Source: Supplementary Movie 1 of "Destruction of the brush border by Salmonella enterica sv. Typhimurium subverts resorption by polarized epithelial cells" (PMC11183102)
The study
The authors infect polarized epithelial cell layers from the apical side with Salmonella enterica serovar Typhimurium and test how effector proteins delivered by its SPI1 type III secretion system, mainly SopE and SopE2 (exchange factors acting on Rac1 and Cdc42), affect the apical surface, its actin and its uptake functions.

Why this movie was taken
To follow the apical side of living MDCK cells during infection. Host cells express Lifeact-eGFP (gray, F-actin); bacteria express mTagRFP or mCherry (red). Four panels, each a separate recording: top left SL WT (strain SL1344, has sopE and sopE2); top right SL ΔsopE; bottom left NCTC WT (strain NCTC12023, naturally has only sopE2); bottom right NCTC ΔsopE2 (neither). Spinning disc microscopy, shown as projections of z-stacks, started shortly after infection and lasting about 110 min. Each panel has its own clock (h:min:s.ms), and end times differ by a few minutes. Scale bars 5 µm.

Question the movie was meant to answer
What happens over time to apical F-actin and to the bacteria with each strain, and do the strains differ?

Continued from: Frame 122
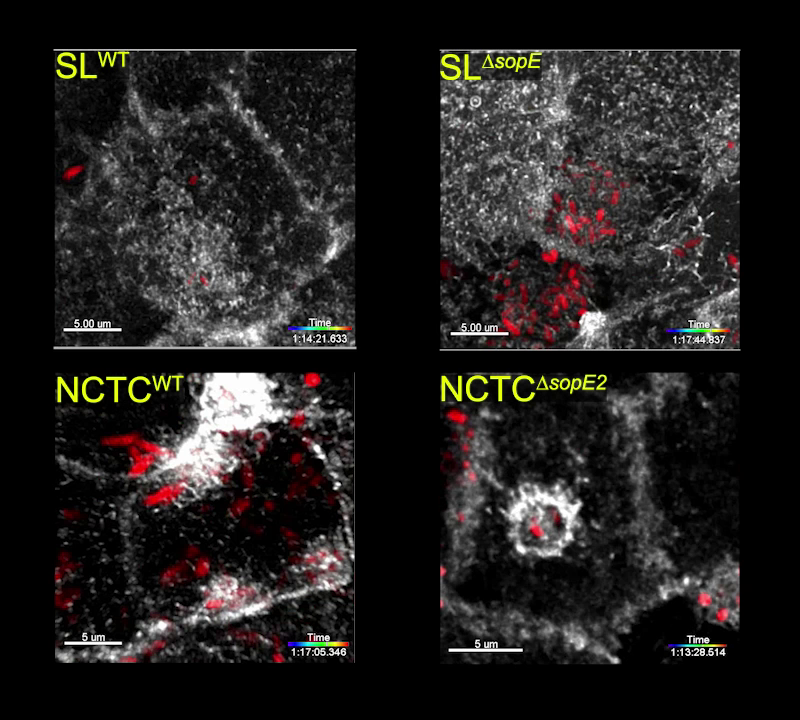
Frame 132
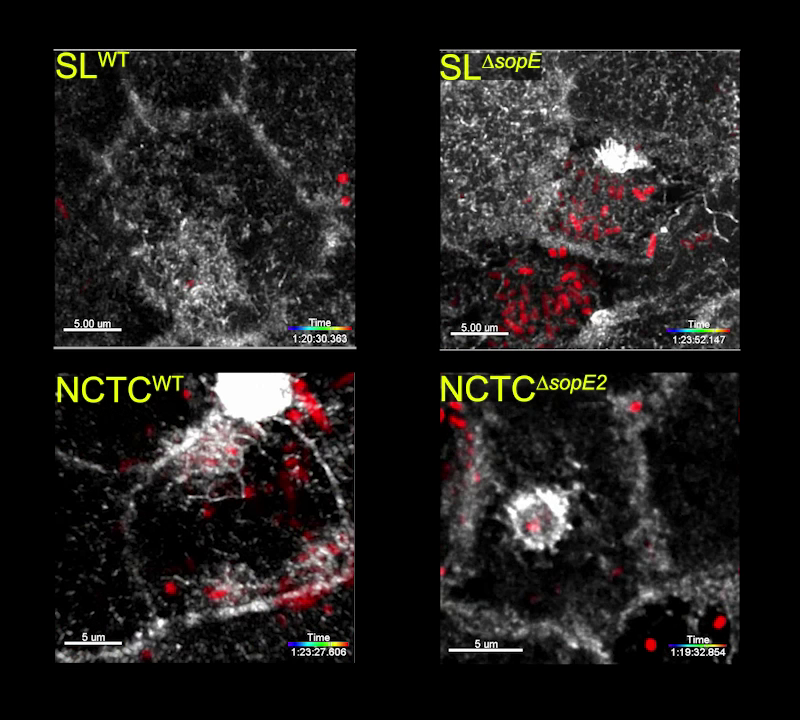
In the SL ΔsopE field, the cell bordering the crowded dark cell, itself carrying few bacteria, now mounts a vigorous ruffle. A spiky F-actin mass nearly 5 µm wide appears at their shared border within 74 seconds, and microvillar puncta dim only across this neighbour, while the crowded cell's actin mesh and the other cells hold steady. The confined, coincident loss argues for actin competition within the ruffling cell rather than focus. The older star loosens into a few long strands.

In NCTC WT, the corner mass becomes solid and smooth again by 1:19:00 and stays so. Since it has already opened into a mesh around bacteria, renewed assembly, perhaps from fresh SopE2 input, is likelier than a bleb. The neighbouring patch loosens around bacterial signals and sends out thin, looping actin strands, perhaps long protrusions or edges of thin membrane folds.

The central NCTC ΔsopE2 ring contracts to about 4.5 µm around its bacterial signal, consistent with slow cup closure, though entry remains unproven; the mesh at the dark cell's edge disperses. Elongated strokes return in SL WT's patch, so microvillar recovery is incomplete.

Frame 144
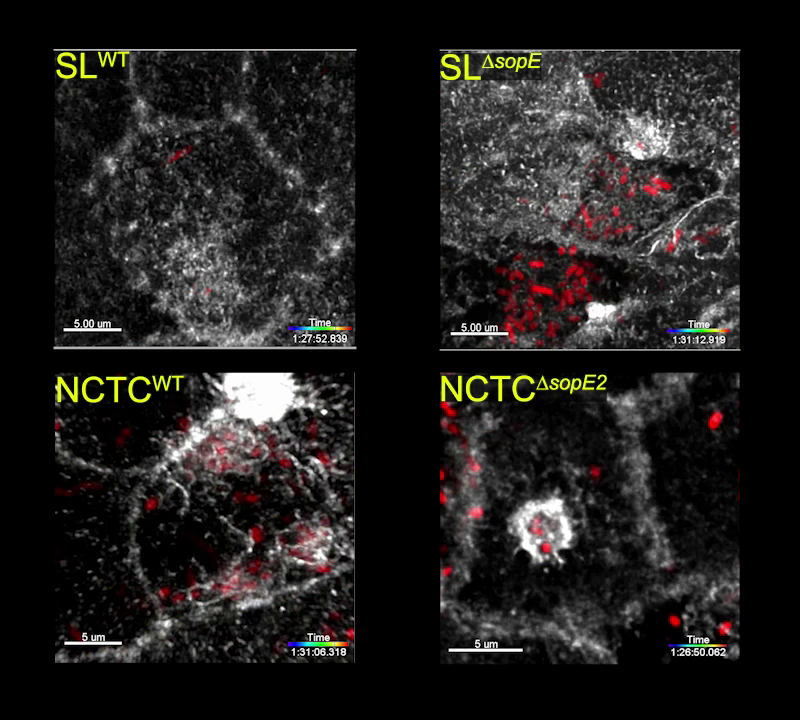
In SL ΔsopE, the neighbour of the crowded cell completes another ruffle burst in about seven minutes. Its actin mass swells to about 6 µm by 1:26:19, then dims and opens by 1:31:12 into a granular mesh with bacterial signal inside. This cell's microvillar signal falls by about 40% until 1:27 and then largely recovers as the mass opens, so actin seems to move into the ruffle and back. Meanwhile, actin gathers around the rod at the crowded cell's border by 1:27:32 and draws out into long strands, so the more bundle-like response also restarts; the old lower-border focus brightens again too.

In NCTC WT, remodelling spreads beyond discrete ruffles: looping strands extend over the nearly bare apical face, and a lacy mesh surrounds bacterial signal near the lower border. Many locally injected sites probably merge their effects. The corner mass roughens at its edge, as a ruffle would.

The NCTC ΔsopE2 ring stays near 4 µm with its centre no emptier than before. Another bacterium reaches the rim at about 1:21 and beds into it, so the cup keeps catching bacteria while its closure pauses. SL WT's patch returns to finer puncta, consistent with slow, fluctuating recovery.

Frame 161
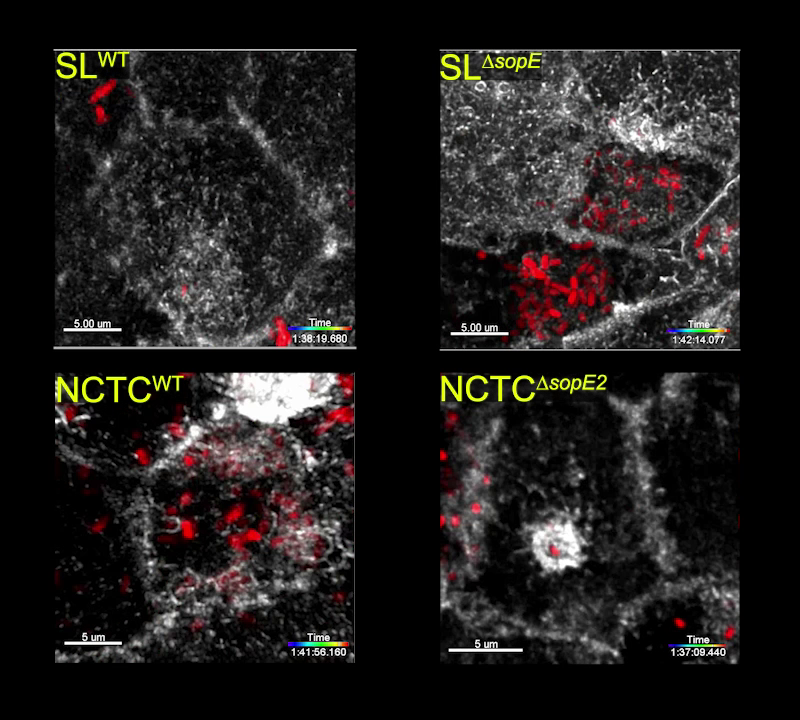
In NCTC ΔsopE2, the host's long-lived actin cup narrows again. The ring shrinks from about 4.1 to 3.7 µm and its centre fills with actin. The older bacterial signals fade by about 1:32, while the rod that bedded into the rim moves toward the centre and stays clear. Slow closure over bacteria sinking below the surface would explain this, as would actin simply collapsing inward. A rod drifting past provokes nothing.

In NCTC WT, bacteria fill the formerly bare apical face, and the long looping strands give way to short hooks curling around individual rods, probably small folds or protrusions at new contacts. The corner mass, cut by the field's edge, spreads sideways from about 7 to 8 µm with a lobed edge, fitting renewed ruffling. The adjoining border broadens and straightens, which could be junctional remodelling or a focus shift.

The SL ΔsopE ruffle disperses into brush-like strokes on the neighbour that raised it, and the lower-border focus fades by 1:39 but rekindles by 1:42. Large rods hold a star-shaped cluster over smaller bacterial signals on the lower cell, perhaps a surface layer above internalised ones.

SL WT's patch barely changes; newly arriving bacteria raise no ruffle yet.

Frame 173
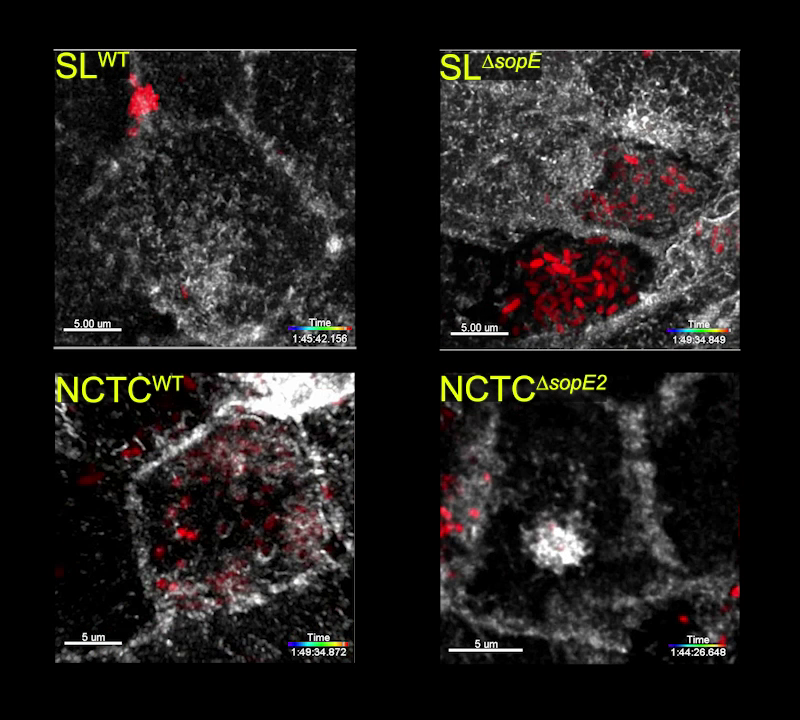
In NCTC ΔsopE2, the host's slow actin cup appears to close over its bacterium. The bacterial signal reaches the centre, fades from about 1:41 and is nearly gone by 1:44:27, as the ring, now about 3.5 µm across, fills into a solid mesh; a second faint signal persists near its edge. Closure over a sinking bacterium fits this sequence, as would a focus shift, so entry remains unproven.

In NCTC WT, the hooks around individual rods disappear while many smaller bacterial signals stay within the cell's outline, suggesting that swimmers left and attached or internalised bacteria remain. The junctional actin belt is now continuous and sharp, so the perimeter endures despite heavy apical remodelling, though focus may sharpen it.

In SL ΔsopE, bacteria spread across the dark cell up to its borders as the star cluster on the lower cell loosens, and large looping strands form on the neighbouring cell from about 1:46, probably membrane folds or long protrusions.

SL WT's patch still holds its bacterial signal; a bacterial clump reaches the cell border without a ruffle so far.

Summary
MDCK cells keep apical actin in microvilli and a junctional belt. Effectors injected by docked Salmonella probably activate Rho GTPases locally, diverting actin into ruffles that can surround bacteria. All four recordings begin with dense microvillar puncta and no ruffle.

The SL WT host raises a ruffle within about a minute of its bacterium settling (11:41). It peaks near 10 µm at 14:08 to 14:45 and shrinks to a spiky remnant by 18 min, leaving a patch of altered strokes still detectable at 1:45. SL ΔsopE hosts probably ruffle at the field's edge (9 to 14 min), raise a small ring at 16 min, then mount repeated ruffles from 27 min, with reticular strands and growing bacterial clusters. NCTC WT hosts respond from about 44:35, mostly along cell borders, and one corner mass persists, fluctuating, to the end. NCTC ΔsopE2 hosts form a modest ring (14 to 33 min), a mesh at a neighbouring cell's edge (24 min to about 1:19), and a mid-cell mesh (from 47 min) that becomes a cup and fills in by 1:44.

Ruffling cells lose microvillar signal while neighbours keep theirs: SL WT to about a quarter, recovering to its starting ratio to the neighbour; NCTC WT by about 80% between 44 and 50 min, its upper neighbour by about 90% by 1:03; two SL ΔsopE cells by 40 to 50%. The NCTC ΔsopE2 decline matches an uninvolved neighbour, so bleaching or focus may explain it.

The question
The movie answers this partly. Every strain provokes apical F-actin assembly around bacteria, but in different forms: one large early burst (SL WT), repeated, smaller ruffles and strands (SL ΔsopE), delayed, intense junctional ruffles (NCTC WT) and slow, loose meshes (NCTC ΔsopE2). Neither exchange factor is strictly required. Microvillar loss accompanies large ruffles with or without SopE. Elsewhere, ruffles without SopE were smaller and slower on average (PMC3167892), and single ΔsopE bacteria left microvilli intact (PMC10018140); the loss here may reflect several bacteria per cell.

One field per strain, unequal bacterial load and different backgrounds prevent ranking SopE against SopE2; fewer NCTC12023 than SL1344 bacteria express SPI1 genes (PMC3167892), which could itself explain the NCTC delay. Uptake is unproven from above.

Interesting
1. The central NCTC ΔsopE2 cup lasts almost an hour, catching further bacteria, while the SL WT ruffle largely collapses in about five minutes. Without the exchange factors, weaker signalling, perhaps through SopB or SipA, may sustain actin but close the cup slowly. I am confident of the duration, but not of the cause. Deleting sopB or sipA, with Rac1/Cdc42 biosensors and side-view imaging, would test it.

2. The SL WT cell regains most of its apical actin signal after the ruffle, yet keeps a remodelled patch for about 90 minutes. Earlier work found the brush border not restored and reticular actin persisting (PMC10018140). Microvilli may regrow abnormally, or underlying bacteria may keep signalling. The patch is clear, its identity uncertain. Ezrin or villin labelling and correlative electron microscopy would help.

3. Bacteria in SL ΔsopE crowd onto two dim-Lifeact cells while brighter neighbours carry few (56 min, 1:49). Both ruffled early, and ruffles are known to stop swimmers and promote cooperative entry (PMC3406100); these cells may also be more permissive, or Lifeact level itself could matter. The pattern is clear but rests on few cells. Testing could combine inside/outside staining, sequential infection with two differently labelled populations, and uptake scored against Lifeact level.

